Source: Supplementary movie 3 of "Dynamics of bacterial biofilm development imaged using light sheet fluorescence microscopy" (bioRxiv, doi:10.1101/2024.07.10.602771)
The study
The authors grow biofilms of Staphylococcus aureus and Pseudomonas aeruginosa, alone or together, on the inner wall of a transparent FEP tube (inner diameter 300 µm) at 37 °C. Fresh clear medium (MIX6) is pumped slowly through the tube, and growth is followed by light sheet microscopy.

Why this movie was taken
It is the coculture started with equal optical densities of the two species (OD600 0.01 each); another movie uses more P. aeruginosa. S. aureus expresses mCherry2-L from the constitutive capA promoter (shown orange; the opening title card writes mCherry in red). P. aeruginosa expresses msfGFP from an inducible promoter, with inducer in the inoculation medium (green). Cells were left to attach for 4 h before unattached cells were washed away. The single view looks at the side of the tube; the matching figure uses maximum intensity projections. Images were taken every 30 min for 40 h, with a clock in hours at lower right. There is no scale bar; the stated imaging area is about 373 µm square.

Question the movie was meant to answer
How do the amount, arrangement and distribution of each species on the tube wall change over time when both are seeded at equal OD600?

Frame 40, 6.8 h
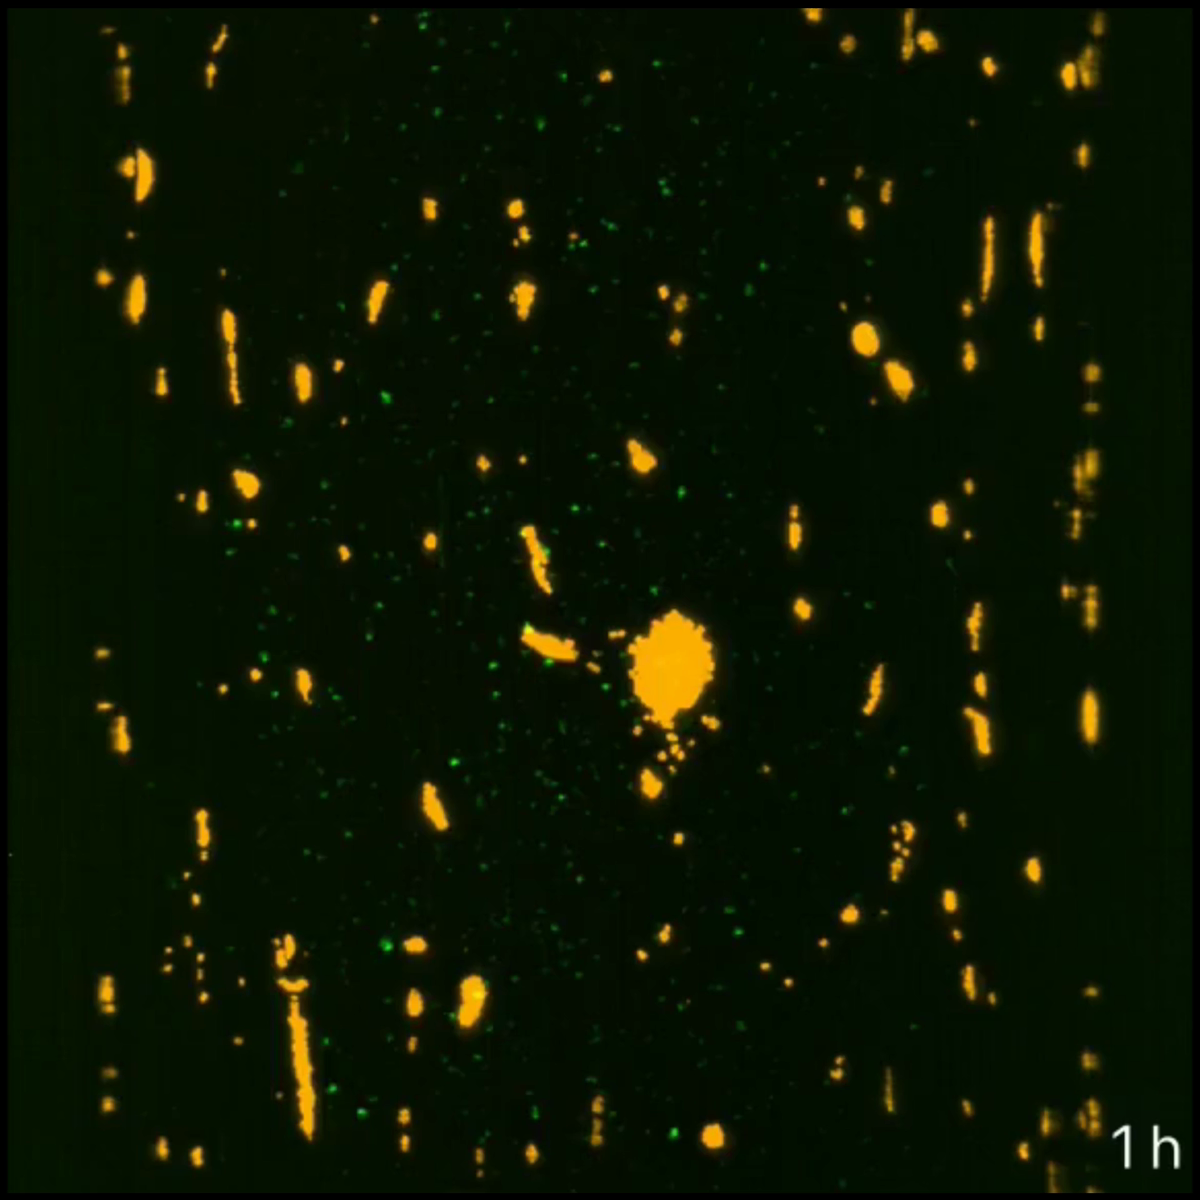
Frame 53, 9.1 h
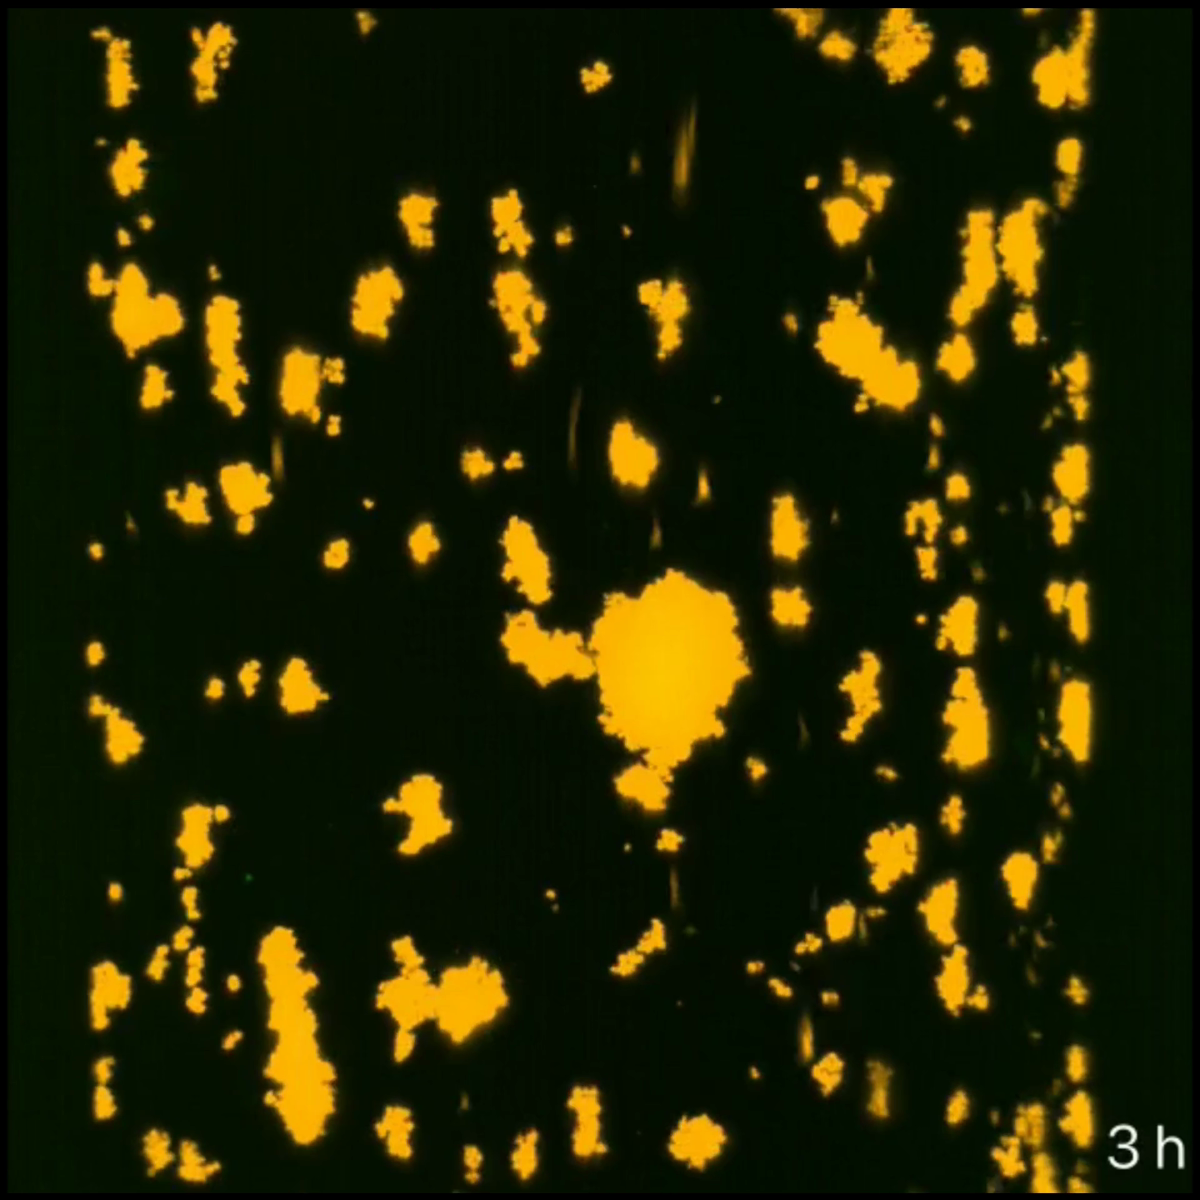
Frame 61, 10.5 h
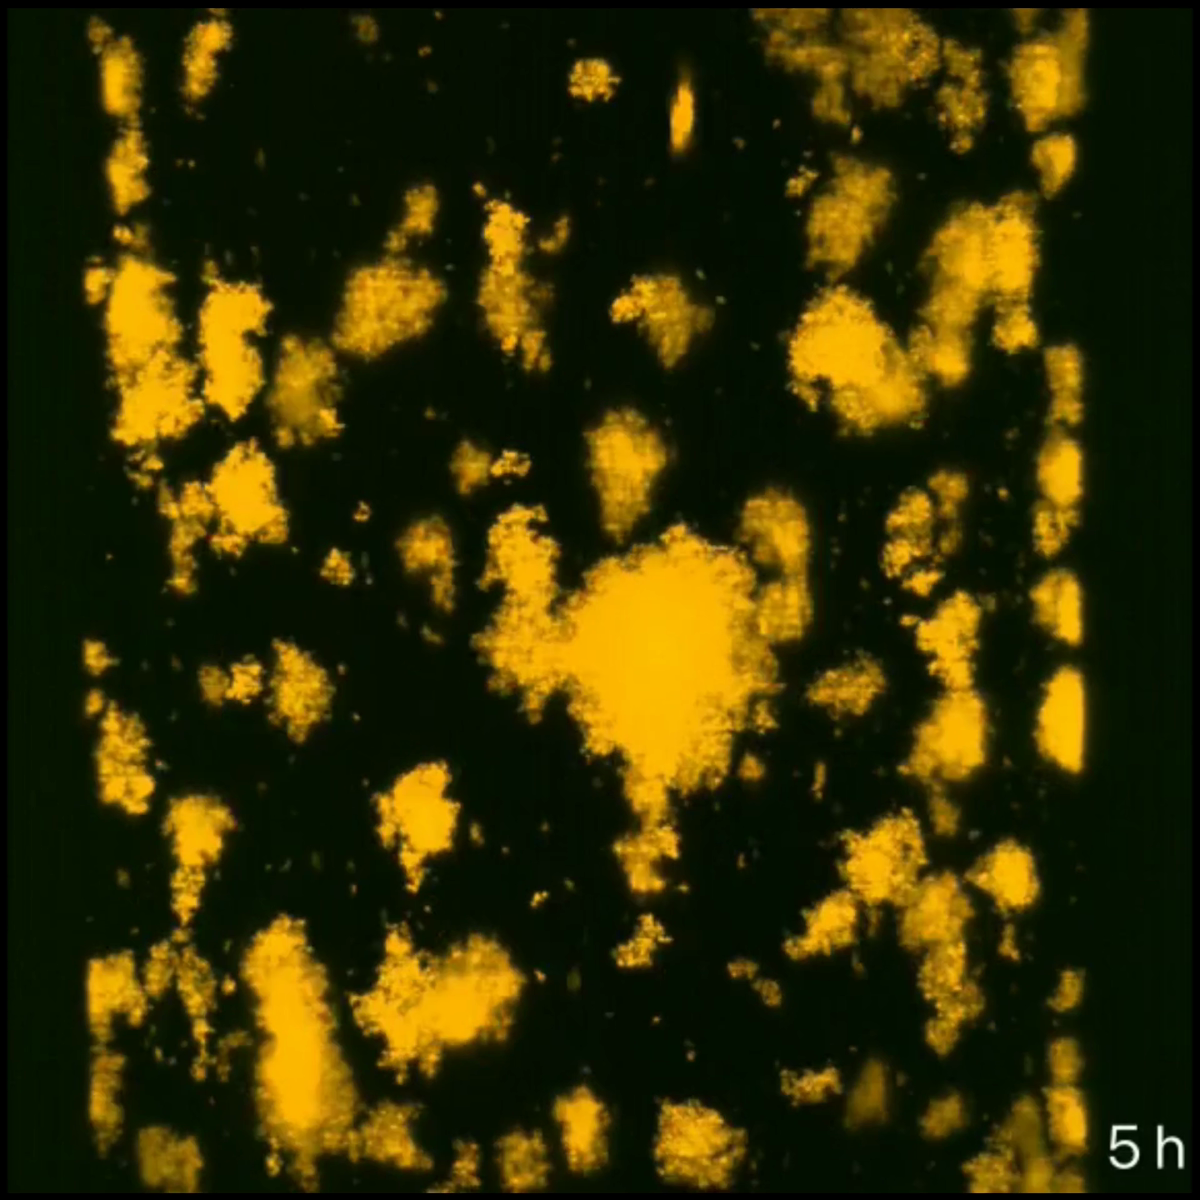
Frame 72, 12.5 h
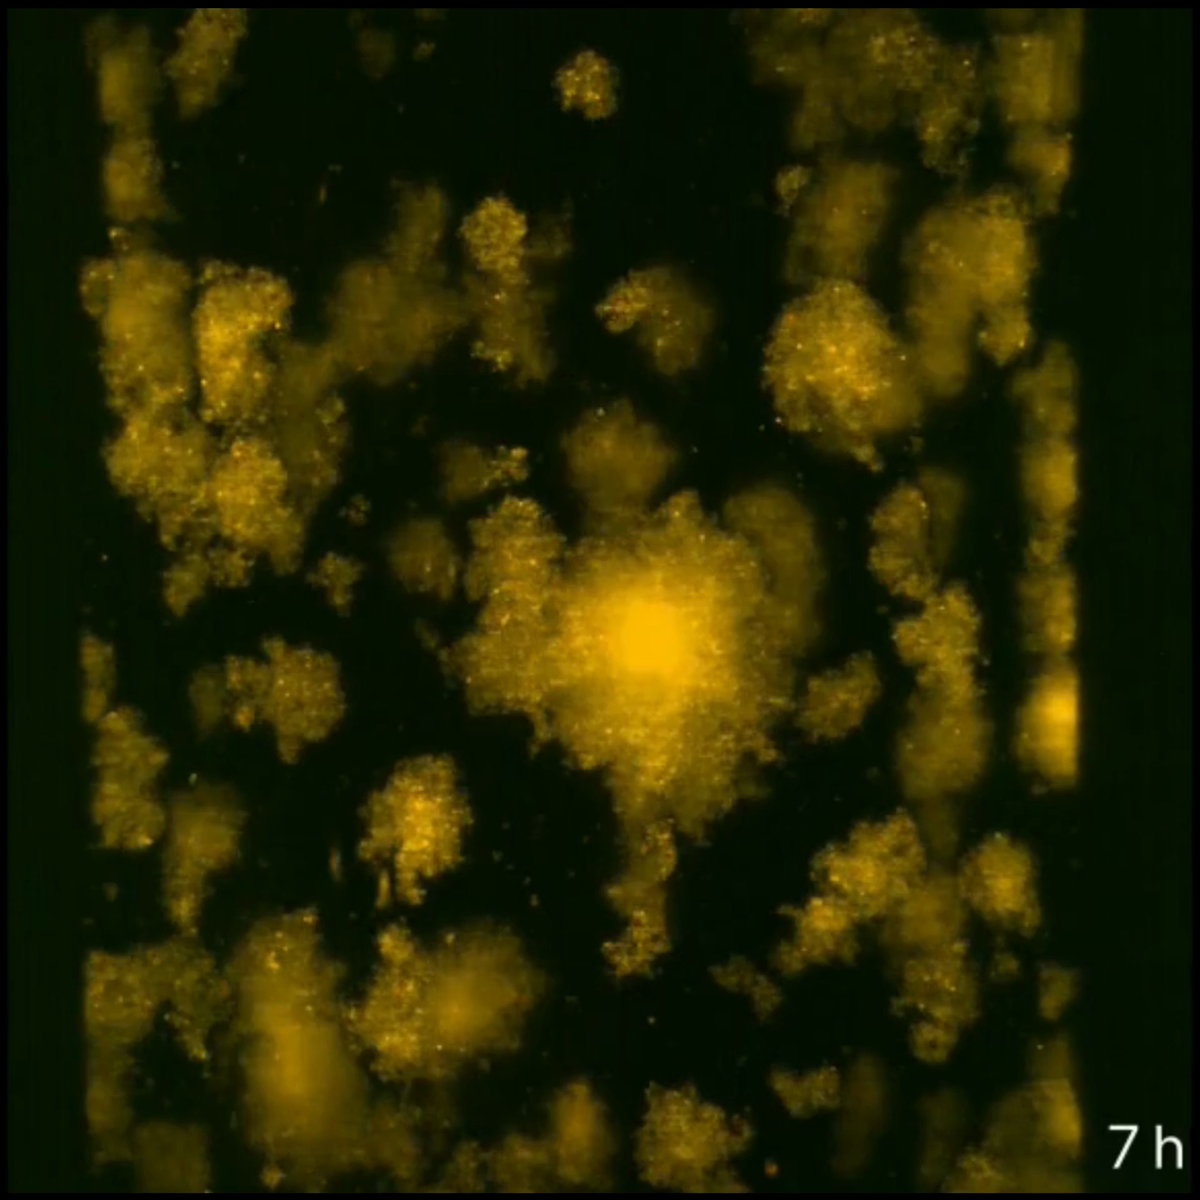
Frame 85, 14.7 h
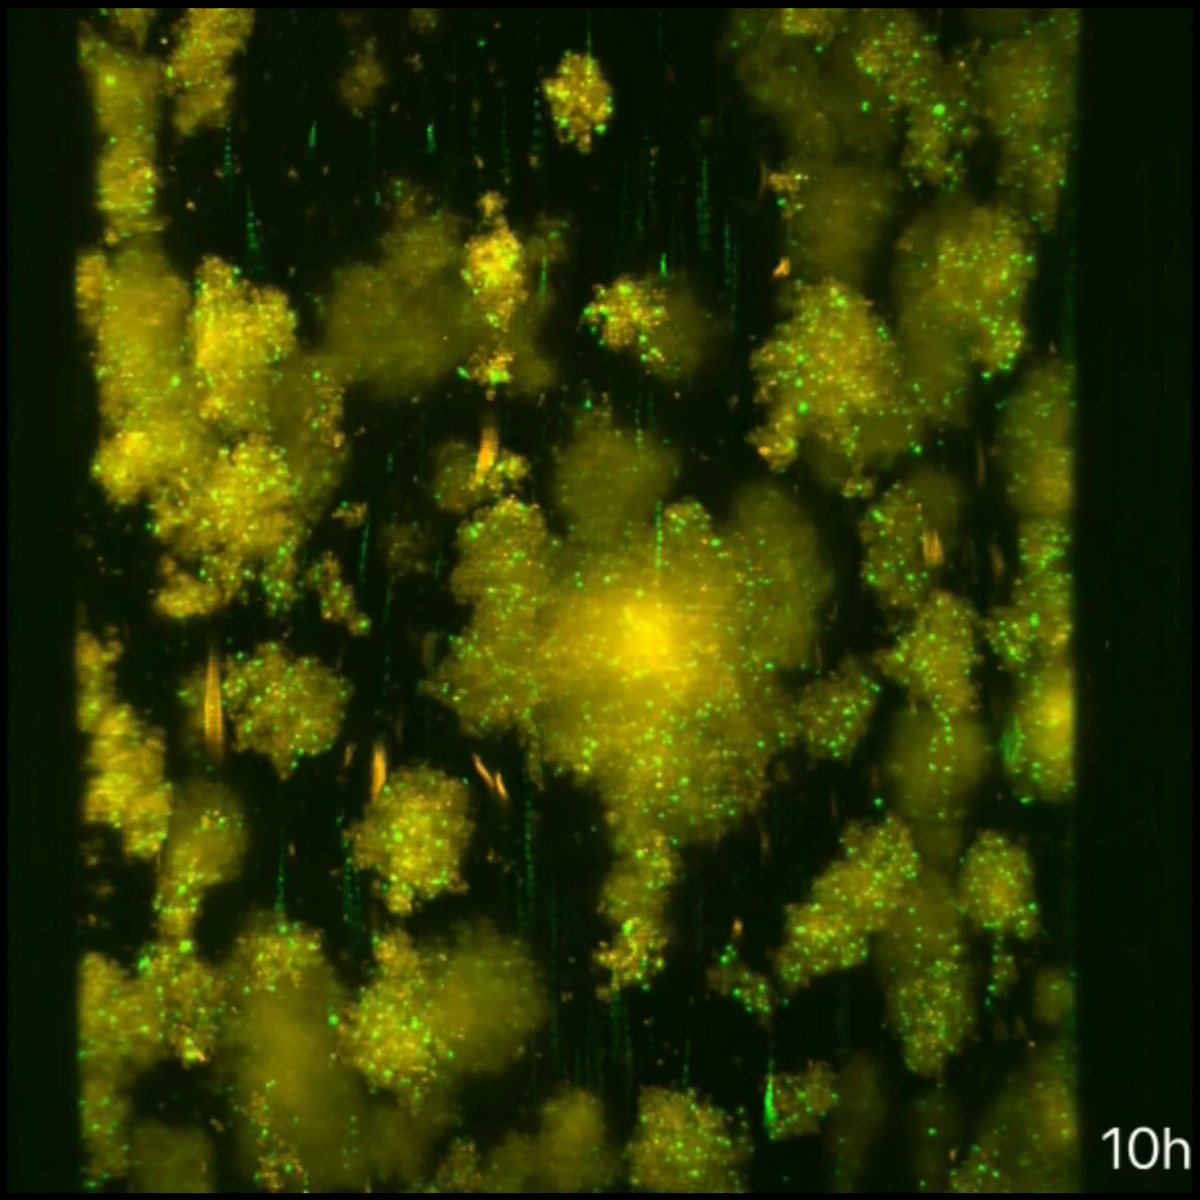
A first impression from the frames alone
P. aeruginosa changes address: early settlers sit on bare wall, the population that reappears sits on S. aureus. At 1 h on the movie clock, GFP specks are scattered over bare wall and few touch S. aureus. They become almost invisible by 2-3 h. When GFP points return in numbers at about 9-10 h, most lie over S. aureus clusters and the wall between is sparse. If cells had only dimmed and then become visible again, many should reappear on the wall, though by 10 h clusters have overgrown part of it. This points to loss of the first wall population plus recruitment, selective survival, or selective reporter activity on S. aureus. It partly counters the reading in notes 5 and 7 that detection alone explains the return. A projection cannot tell attachment to clusters from cells above or below them.

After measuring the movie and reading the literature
Early green specks float; later ones sit on clusters
In one tube, the Pseudomonas specks in the first image are all gone by the next and look like floating cells rather than wall settlers, while at about 9 hours 919 of 935 bright Pseudomonas spots lie over Staphylococcus clusters, an overgrowth the authors already describe.

Two tests the claim needs cannot be run: depth of each spot, and GFP at fixed contrast with a constitutive reporter. There is also only one 1:1 tube, and the 5:1 tube does not repeat the pattern. What follows is limited by that.

The reader saw a change of address: P. aeruginosa on bare wall at 1 h, on S. aureus at 9-10 h. The second half holds in projection. The first half probably does not.

The early specks appear in one stored image. None of 166 is in place in the next. Cells lining a cylinder should be densest toward the edges of a side view; cells in the lumen should be densest in the middle. The specks are strongly central (k=2.34), while S. aureus objects in the same image (-0.16) and late GFP points (0.10) are nearly flat, and spots between clusters at 11 h, many of them flow streaks, match a filled lumen (0.56). Movie 4's equally faint early P. aeruginosa are edge-dense and persist. The 0 h brightfield shows cocci but no evident rods where fluorescence has 27 specks. I infer leftover floating cells, about 80%. Against this, the specks are more central than a filled lumen predicts, which I cannot explain, and the flow state is unknown.

The later pattern is firm as a count. Between consecutive images bright spots rise from 20 to 935; 919 lie over clusters covering 57% of the view, against a null maximum of 62.5%, and 13 of 14 large cluster regions carry one. It weakens to 2161 of 2443 at 11 h, when streaks fill the gaps. First-image positions predict nothing: 1 of 131 open sites has a later spot, so return in place is very unlikely.

Cause is untested. Capture from the flow fits the streaks and persistent cluster spots. But the jump is too fast for division, streaks are few when it happens, some dim precursors exist at frame 78, and GFP swings on and off clusters together. Dark cells becoming visible is nearly as likely. The 'bare' wall may hold dark cells too: P. aeruginosa alone is nearly invisible for about 13 h.

In 5:1, the wall fills first.

The paper already reports the rise after 9-12 h, overgrowth of cluster surfaces, and wall colonisation in 5:1. The nearest paper I opened, PMC11389416, shows P. aeruginosa seeking and invading S. aureus colonies. What remains is a caution: the 0 h panel should not be taken as attached P. aeruginosa. Raw stacks would decide it.

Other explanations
A. True wall settlers lost within one image interval: about 12%. For: total loss. Against: central profile; movie 4 wall cells stay.
B. Wall cells that dimmed and returned in place: under 5%. Against: 3.4% overlap with 9 h spots against 3.1% by chance; 1 of 131 open sites.
C. Cells already on clusters but dark, switched on or revealed by acquisition or display: about 40% as main cause of the jump. For: 20 to 935 in one step is too fast for division; dim precursors at frame 78 (17% above threshold against 5% control); inducer named only for the inoculum; GFP swings on and off clusters together (frames 85, 88, 96: on 28, 80, 42; off 4, 18, 3); movie 4 wall GFP reads 18.8, 63.6, 25.6 in successive images. Against: between 78 and 82 haze rises 3-fold but spots about 15-fold, and outside-tube green hardly moves (18.3 to 18.8). A changed black level could still do this.
D. Dark P. aeruginosa on the apparently empty wall (cluster-selective GFP): not excluded; movie 2 shows long GFP silence, and the 48 h brightfield shows a packed wall layer, though that is well after this window.
E. S. aureus texture read as GFP: invalidates on-cluster counts before frame 78; cannot give 935 against 20.
F. Chance overlap in projection: rejected by shift null, but clusters have more surface than projected area, so density ratios (22-90) overstate preference.

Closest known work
Nearest, opened (passages): PMC11389416. Live confocal imaging; P. aeruginosa moves by type IV pili to S. aureus colonies, surrounds, invades and disrupts them. Same: association with S. aureus, then disruption. Differs: crawling from nearby, mutants, no tube flow in the passages read. Left as new here: only a count (919 of 935, one tube) and the correction about the first image.
PMC6222129 (opened, passages): its introduction cites Psl-expressing mucoid P. aeruginosa occupying the upper layer of biofilms with S. aureus.
PMC4895107 (opened, passages): S. aureus protein A binds type IV pili and Psl and reduces plastic attachment of some isolates; but culture supernatant stimulated biofilm in 15 of 24 isolates tested, so it does not predict an empty wall.
PMC13127463 (opened, passages): surface preconditioning by S. aureus did not seem to enhance P. aeruginosa colonisation; against a general landing-site effect.
PMC6910820 and PMC8426923 (not opened; search abstracts only).

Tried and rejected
Discarded: on-cluster spots before frame 78 (S. aureus texture); on-cluster counts in movie 4 (subtraction fails, zero spots even where green is visible); a script that crashed. Weak positive control: movie 4 wall cells before re-brightening give only 0.3-1.4 contrast against 20, so failure to see dim precursors in movie 3 does not prove absence. Went against my reading: specks are more central than a filled lumen (k=2.34); frame 78 has some dim precursors at the later cluster sites; enrichment is weakest at frame 88; no repeat in movie 4. Cannot be run: depth of specks, fixed-contrast GFP, a second 1:1 tube, constitutive reporter, inert beads.

